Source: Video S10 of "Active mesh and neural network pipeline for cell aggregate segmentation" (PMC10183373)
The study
The authors build a pipeline that combines a neural network with deformable 3D meshes to segment and track cells in small aggregates. They apply it to six cultured organoids from healthy mouse mammary gland, filmed live by dual-view oblique plane (light-sheet) microscopy with a membrane label (tdTomato) and a DNA dye (SiR-DNA).

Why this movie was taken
It shows the segmentation of one organoid ("Movie 4" of six); no drug or other perturbation is described. It is a single-panel 3D rendering of meshes, not raw fluorescence. Solid volumes are nuclei; the surrounding wireframes are cell membranes. Nuclear meshes were corrected by hand; membrane meshes were generated from them automatically. The meaning of the individual colours is not stated. The view removes centroid motion and follows the solid rotation of the organoid. Imaging was every 11 min for 24 h; the file has 133 frames, with no printed clock or scale bar. A nucleus is about 8 µm across.

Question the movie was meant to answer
Can individual cells and nuclei be segmented and followed over the recording, and how do their positions, shapes and number behave in a view that follows the whole organoid?

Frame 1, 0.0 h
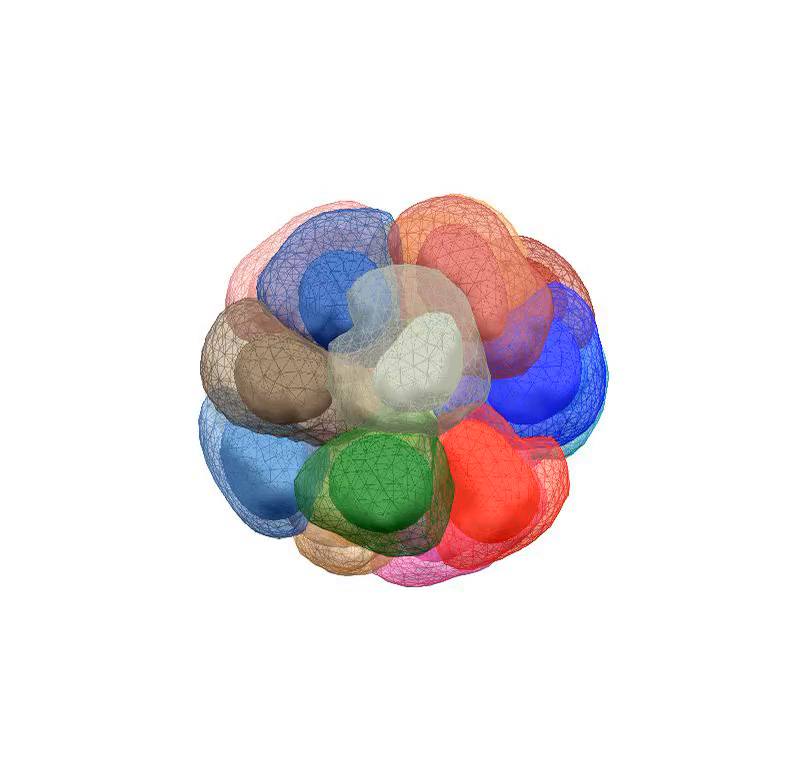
This is a mammary epithelial organoid at an early, small stage, a compact ball of cells with each nucleus (SiR-DNA) and its plasma membrane (tdTomato) rebuilt as a mesh. In such organoids, E-cadherin junctions and cortical actomyosin normally pull cells together and round the aggregate, while contact with the matrix orients polarity. The cells divide to enlarge the ball and may later open a lumen, and many mammary spheres also rotate collectively as their cells crawl on the matrix. This view removes drift and whole-body rotation, so what remains should be cells changing neighbours, changing shape or dividing over 24 h.

At the start the organoid is cohesive and lobed, about four nuclear diameters (roughly 30–35 µm) across. About eight cells face us, with parts of at least five more behind them. Each facing cell has one smooth, round to ovoid nucleus, consistent with interphase, although a surface mesh cannot show chromatin condensation. Cells bulge at the free surface and fit closely against their neighbours, as expected from adhesion balanced by cortical tension. Some nuclei sit off-centre, and the central cell's is wedge-shaped, perhaps squeezed by crowding. Its notched outline is weaker evidence, because membranes were segmented automatically. A lumen cannot be judged from outside.

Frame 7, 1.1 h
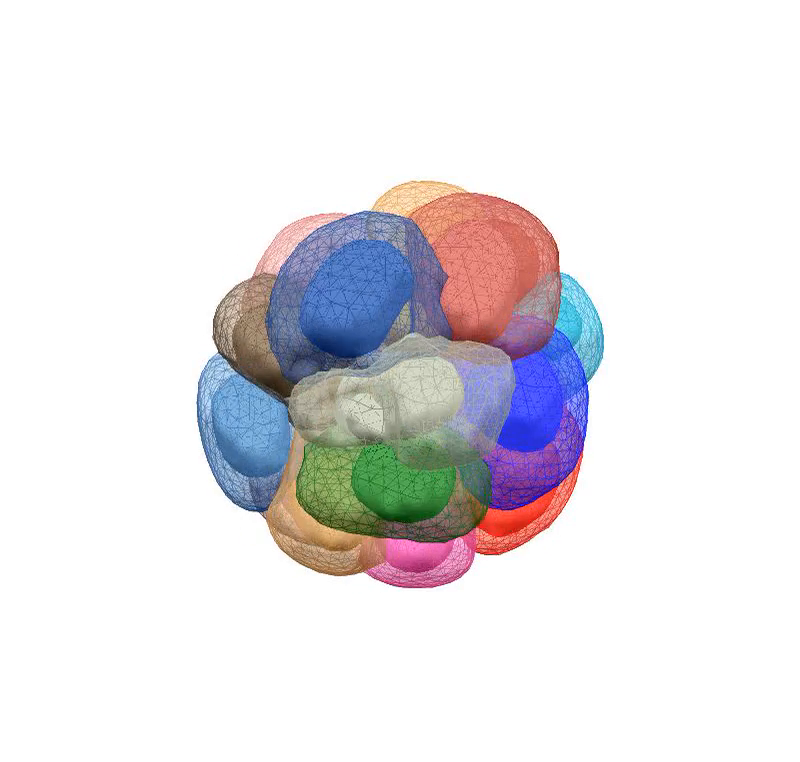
The organoid stays cohesive while its cells slide past one another. The central cell stretches sideways over about an hour, and the cell just below it widens with it. A neighbour that touched both at the start has been pushed toward the rim and partly covered by the cell beside it. This looks like neighbour exchange, probably driven by actomyosin remodelling junctions or by cells crawling. The surface cells move in differing directions, so leftover whole-body rotation alone is a poor explanation, though it could contribute to cells emerging at the rim.

The central nucleus loses its wedge shape within about 20 min, then lies ovoid along the cell's new long axis, so the earlier wedge was a passing shape. At 1.1 h a small second body appears beside it in a narrowed, crumpled flank of the cell. A companion rendering shows the same nucleus from another side at this time as one smooth body with no partner. Division is therefore unlikely, and the small body is probably part of the one nucleus showing through a fold of the membrane mesh.

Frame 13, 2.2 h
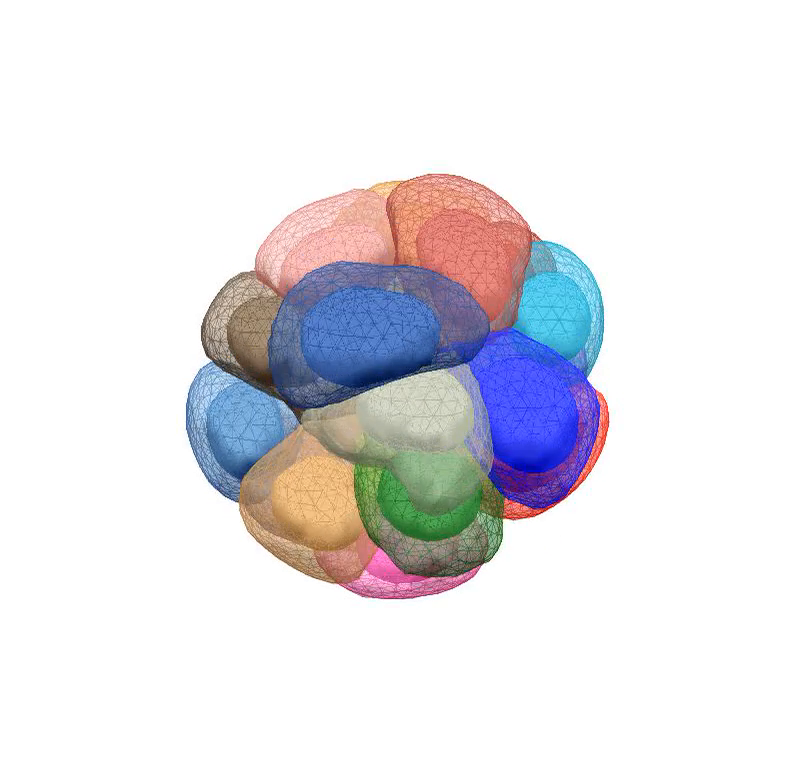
The outer cells are exchanging neighbours while the organoid stays cohesive. The cell above the central one spreads sideways over it until it meets the central cell's right-hand neighbour, closing off the surface contact between the central cell and the cell at its upper right. This resembles a T1 exchange, in which one junction shrinks as another grows, probably through actomyosin tension and adhesion turnover, although deeper contacts may persist.

The spreading cell's nucleus swings from oblique to transverse and lengthens, turning about 40° between 1.5 and 1.8 h, and then holds that orientation. It probably follows its cell's new long axis through cytoskeletal coupling or compression. The central cell gives up much of its sideways stretch and extends down over the cell below, which narrows and exposes more of its left-hand neighbour. Residual rotation may add to cells emerging at the rim.

The central cell shows one elongated nucleus at 1.3 h. It looks creased into two lobes at 1.5 h, then is a single smooth ovoid from 1.6 h, so no division follows. The crease is a passing deformation or a mesh error.

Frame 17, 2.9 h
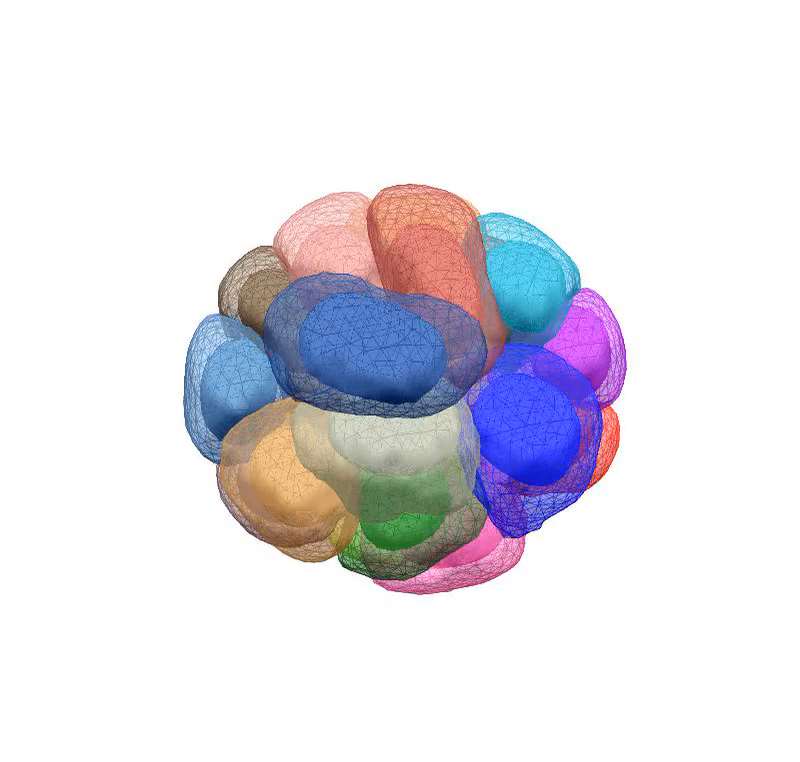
The organoid keeps rearranging as a cohesive ball, and its facing cells now overlap rather than simply trade places. The central cell spreads down over the cell below, its narrow lower tip becoming a broad flap by 2.5 h that hides much of that neighbour by 2.9 h. The cell above meanwhile slides down across the top of the central nucleus. The surface contact it made with the right-hand neighbour persists, which supports a real neighbour exchange. Overlap like this probably reflects crawling or uneven cortical tension.

The right-hand cell extends a tapered lower flank while its nucleus stays mostly above it. This could be a protrusion filling space beside the receding lower cell, though the crumpled membrane mesh may exaggerate it.

Another cell emerges at the right rim from 2.4 h. It appears whole from behind its neighbours, so it is not evidence of division. Upper cells shift left while the bottom cell shifts right, so residual rotation may contribute but one rigid turn cannot explain everything.

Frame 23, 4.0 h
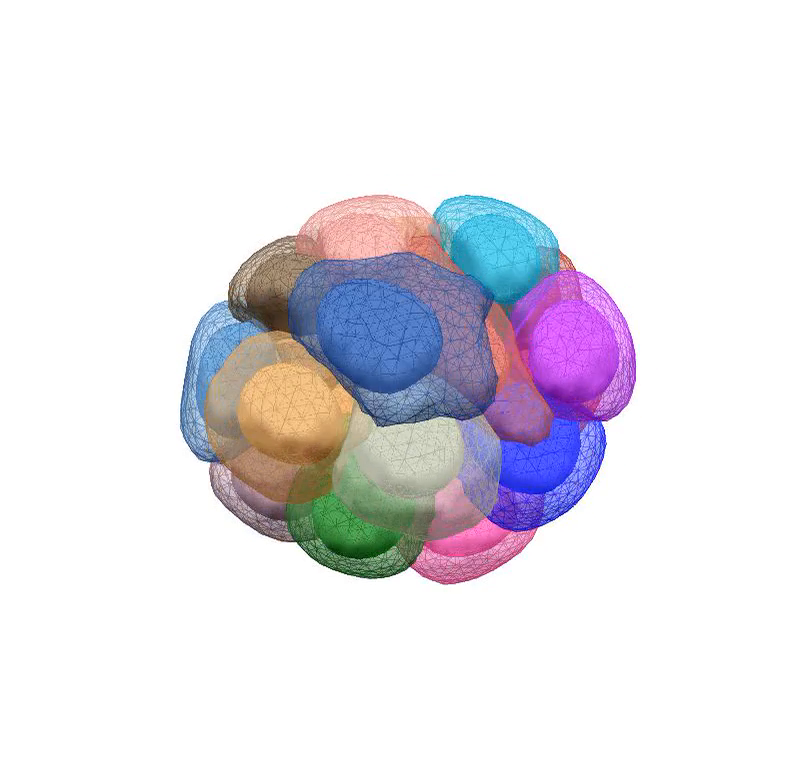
The upper-right cell is working its way through the surface layer, and this undoes the earlier neighbour exchange. From about 3.1 h its lower end tapers into a tongue that pushes between the upper cell and the right-hand cell, and by 4.0 h it overlies part of the right-hand cell and nears the central cell's flank. The surface contact I called persistent is therefore lost or nearly so. Its upper end meanwhile withdraws from the rim and the cells on either side meet behind it. An advancing front with a closing rear suggests crawling or intercalation rather than a passive bulge.

The upper cell's nucleus becomes rounder as its body extends toward the central cell, so transverse compression has probably eased. Its ragged edge at 3.8 h may be mesh error.

The central cell slides off the lower cell onto the bottom-right cell. Opposing shifts of neighbours argue against purely rigid rotation, though rotation may help expose another cell at the lower-left rim. No visible nucleus divides.

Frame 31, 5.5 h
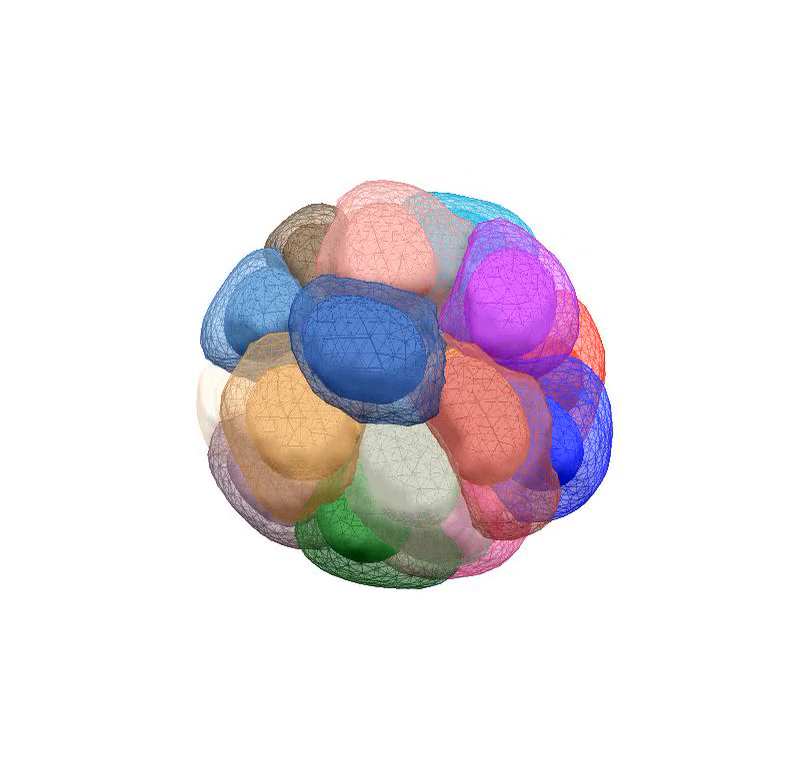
The upper-right cell completes its intercalation, its body following the tongue it sent out earlier. Its nucleus, mostly hidden behind the upper cell at 4.0 h, lies fully exposed in the surface layer by 4.5 h. The cell then wedges in beside the central cell and, by 5.5 h, reaches down over the bottom-right cell. A leading protrusion with the nucleus trailing strengthens the case for crawling, probably with actomyosin pulling up the rear.

Neighbours make room. The upper cell withdraws its broad right flank, briefly keeping a corner against the right-rim cell, and is compact by 5.5 h. The right-hand cell is pushed to the rim. The central nucleus swings and lengthens along its narrowing cell, probably squeezed from both sides.

The organoid's outline becomes rounder, consistent with cortical tension and adhesion compacting it, although rotation may contribute, as it may to cells emerging at both rims. No visible nucleus divides.

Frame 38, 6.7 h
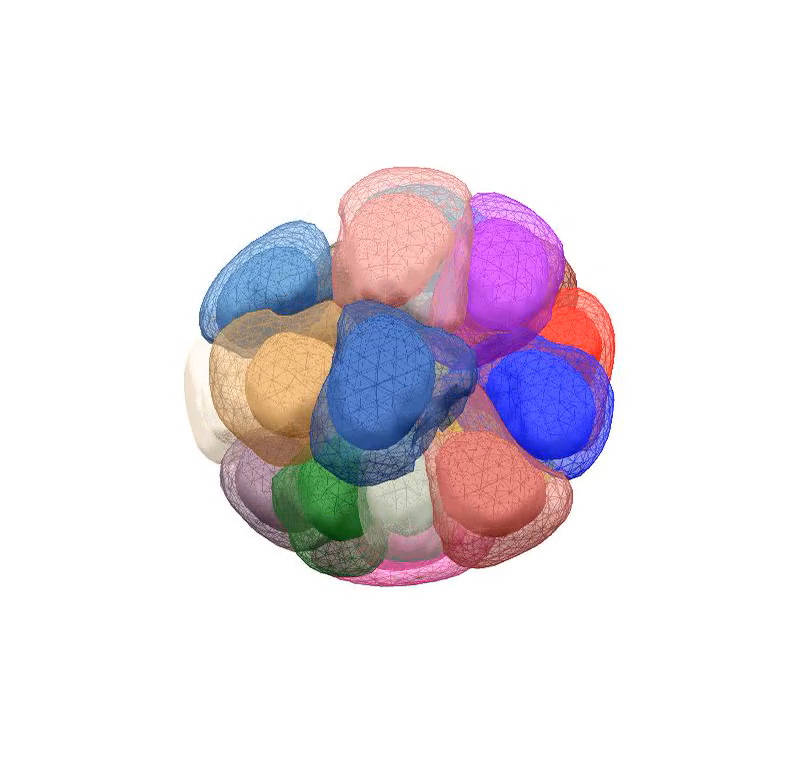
The intercalating cell keeps moving through the surface layer toward the bottom of the organoid, and neighbours close in behind it. Its body and nucleus clear the central region by about 6.2 h, and its rear thins to a tapered tail, consistent with a crawling cell pulling up its rear.

The upper cell, compact at 5.5 h, sends a flank into the vacated space by 5.6 h, renewing contact with the right-rim cell. The right-hand cell returns from the rim, its nucleus fully exposed by 6.7 h, so its displacement was reversible. The upper cell's nucleus swings from transverse toward lengthwise as its body extends down, probably following the cell's new axis.

The central cell becomes partly buried: the upper cell covers its top and the bottom-left cell now overlaps its side. Whether it moves inward is unclear from outside.

The outline is lobed again, with an upper-rim cell bulging outward between 6.5 and 6.7 h, so the earlier rounding was not lasting compaction. Residual rotation may contribute to the rim changes. No visible nucleus divides.

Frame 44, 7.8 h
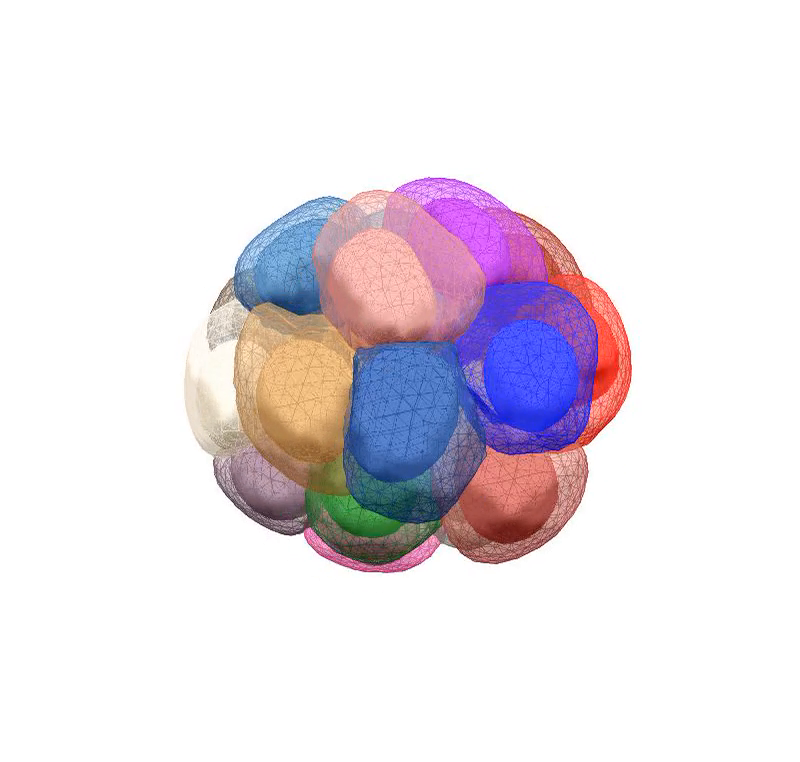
The surface layer closes over a gap beside the cell that moved down from above and now sits centrally, and one set of contacts changes hands. That cell's crumpled right flank briefly sends a tongue toward the bottom-right cell at 6.9 h, then fills out into a smooth, blocky edge by 7.3 h. A short-lived protrusion fits, though the ragged membrane may be mesh error.

The fastest change comes between 7.1 and 7.3 h, when the right-hand cell broadens toward the centre. It meets the cell at the top and separates the upper-right cell from the central one, another T1-like exchange at the surface. Its nucleus follows only slightly, suggesting its edge spreads first.

The already partly buried cell below all but disappears as its neighbours spread across it; whether it sinks inward remains unclear. The top cell slides inward over the upper-right cell, so its earlier bulge was temporary. Left-side cells shift right while the upper-right cell shifts left, which rigid rotation alone cannot explain. No visible nucleus divides.

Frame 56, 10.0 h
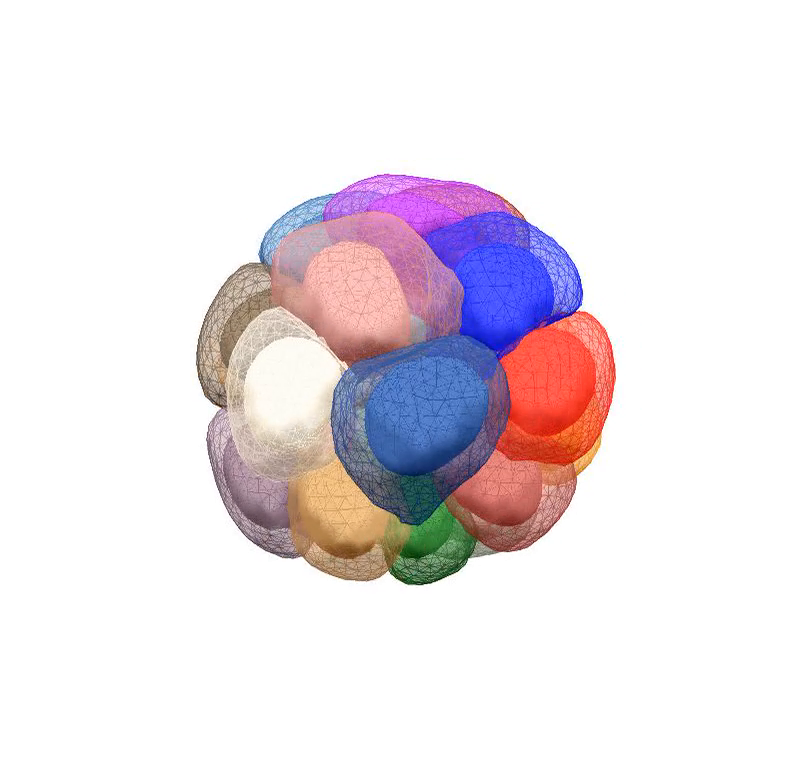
The central cell swaps neighbours on both flanks, as cells from opposite rims move in beside it. On the left, the neighbour it had at 7.8 h tapers at its top and slides down toward the bottom of the organoid. The left-rim cell follows into the space, separating that neighbour from the top cell and reaching the central cell by about 9.3 h.

On the right, the right-hand cell stretches lengthwise between 8.2 and 8.9 h with its nucleus, then pulls its tapered lower end upward and becomes compact. The right-rim cell fills the gap, touching the central cell and cutting the right-hand cell off from the bottom-right cell. A retracting tail suggests actomyosin contraction.

The central cell widens at its top, and its nucleus turns from lengthwise to oblique-transverse, probably following the new shape. Some swirling motion may be residual rotation, but opposite rims converging cannot come from one rigid turn. The outline is rounder again. No visible nucleus divides.

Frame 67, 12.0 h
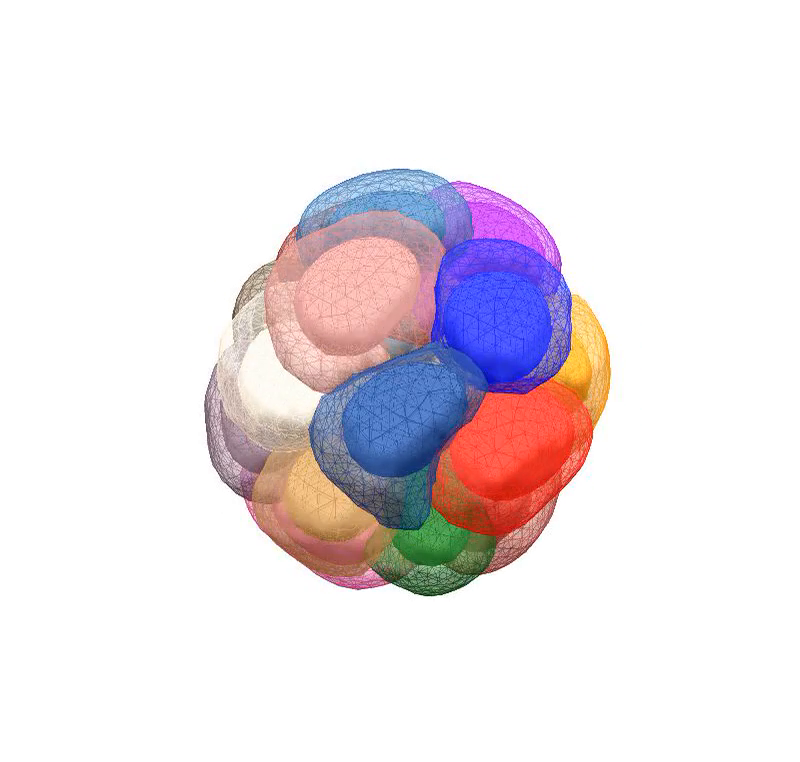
The right-rim cell now crawls or is squeezed down through the surface layer, taking over another cell's contacts. It spreads across the bottom-right cell, separating it from the central cell, and by 11.6 h reaches the bottom cell. Its nucleus moves with it and becomes obliquely elongated by 12.0 h, consistent with the whole cell moving rather than just its edge.

The central cell first extends a flank toward its left neighbours, clearest from 10.7 h, then narrows as the right-rim cell advances. By 12.0 h its right side is indented and a tapered tail lies over the bottom cell. It is probably deforming under neighbour pressure, though its own contraction could contribute. The top cell spreads down over the left-hand cell; its nucleus swings from lengthwise to oblique-transverse only between 11.6 and 12.0 h.

Several rim cells circulate the same way, so residual rotation probably exposes another cell at the right rim. It cannot explain the changed contacts among neighbours. No visible nucleus divides.

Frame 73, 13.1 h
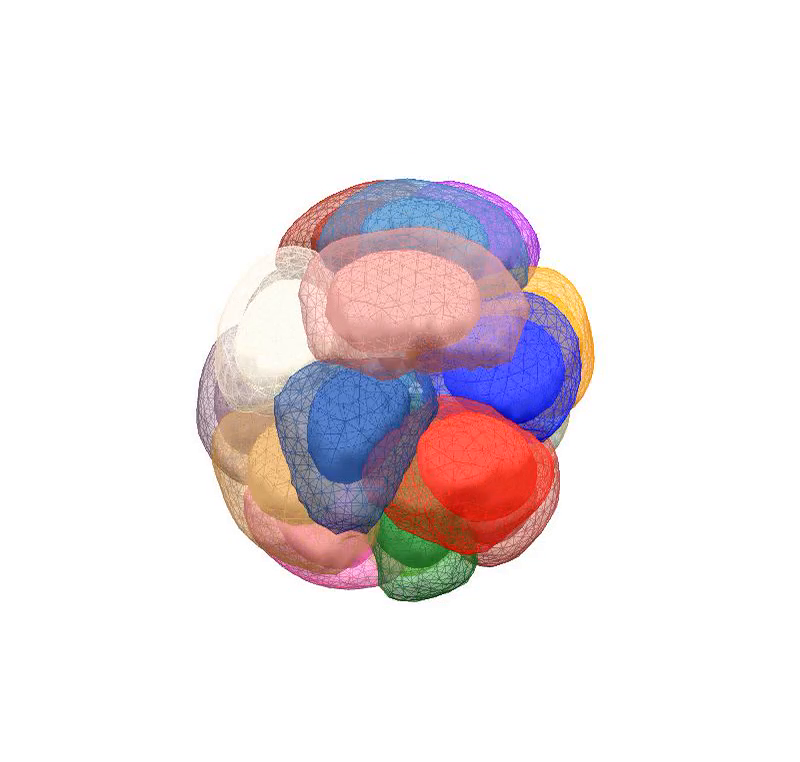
The top cell crawls or spreads rightward over the compact right-hand cell, closing a surface gap through which deeper cells showed. A thin flank appears from about 12.4 h, broadens by 12.7 h and overlies much of the right-hand cell's upper half by 13.1 h. The top cell's nucleus lengthens transversely along the same axis, but it lags well behind the membrane. A spreading edge ahead of the nucleus fits actin-driven protrusion, with the nucleus probably stretched as the cell flattens.

The central cell loses its tapered tail by 12.2 h, so that extension was brief or partly a mesh error. From 12.9 h it lengthens again toward the bottom, and its nucleus swings from oblique-transverse to lengthwise. The cell that came from the right rim pushes a flank against its lower side, so squeezing is likely.

Surface cells circulate in one direction, consistent with residual rotation, but rotation cannot explain the new flank or changing shapes. No visible nucleus divides.

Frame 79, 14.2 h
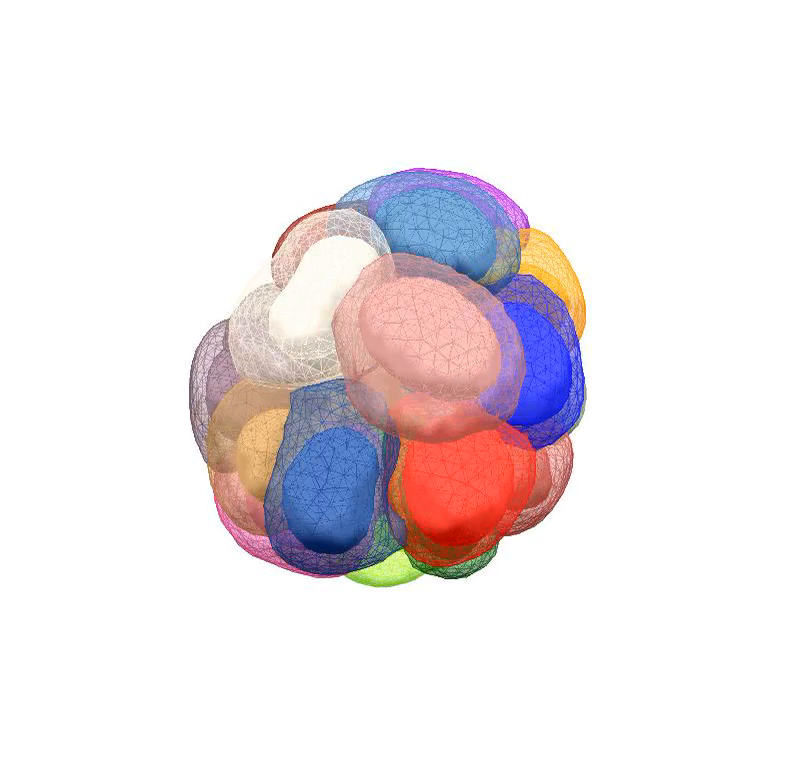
The top cell finishes its move into the surface layer by pulling its body in behind the spread flank. The flank reaches the cell that came from the right rim by 13.3 h, separating the central cell from the right-hand cell, a T1-like exchange. The cell then compacts over this new contact, and its nucleus follows downward, becoming rounder and oblique by 14.2 h, so the earlier stretching was reversible.

The central cell lengthens toward the bottom, and its nucleus slides from the upper to the lower part of the cell, leaving a narrow nucleus-free rear. Real nuclear translocation is likely, since the nucleus moves relative to its own membrane; actomyosin contraction behind it or pulling by microtubules could drive this.

The left-hand cell extends the opposite way and meets the upper-rim cell beside the departing top cell. Its nucleus is elongated and waisted at 14.2 h, possibly squeezed, but remains one body. Opposing movements argue against rotation alone, although rotation may expose the new cell at the bottom rim. No visible nucleus divides.

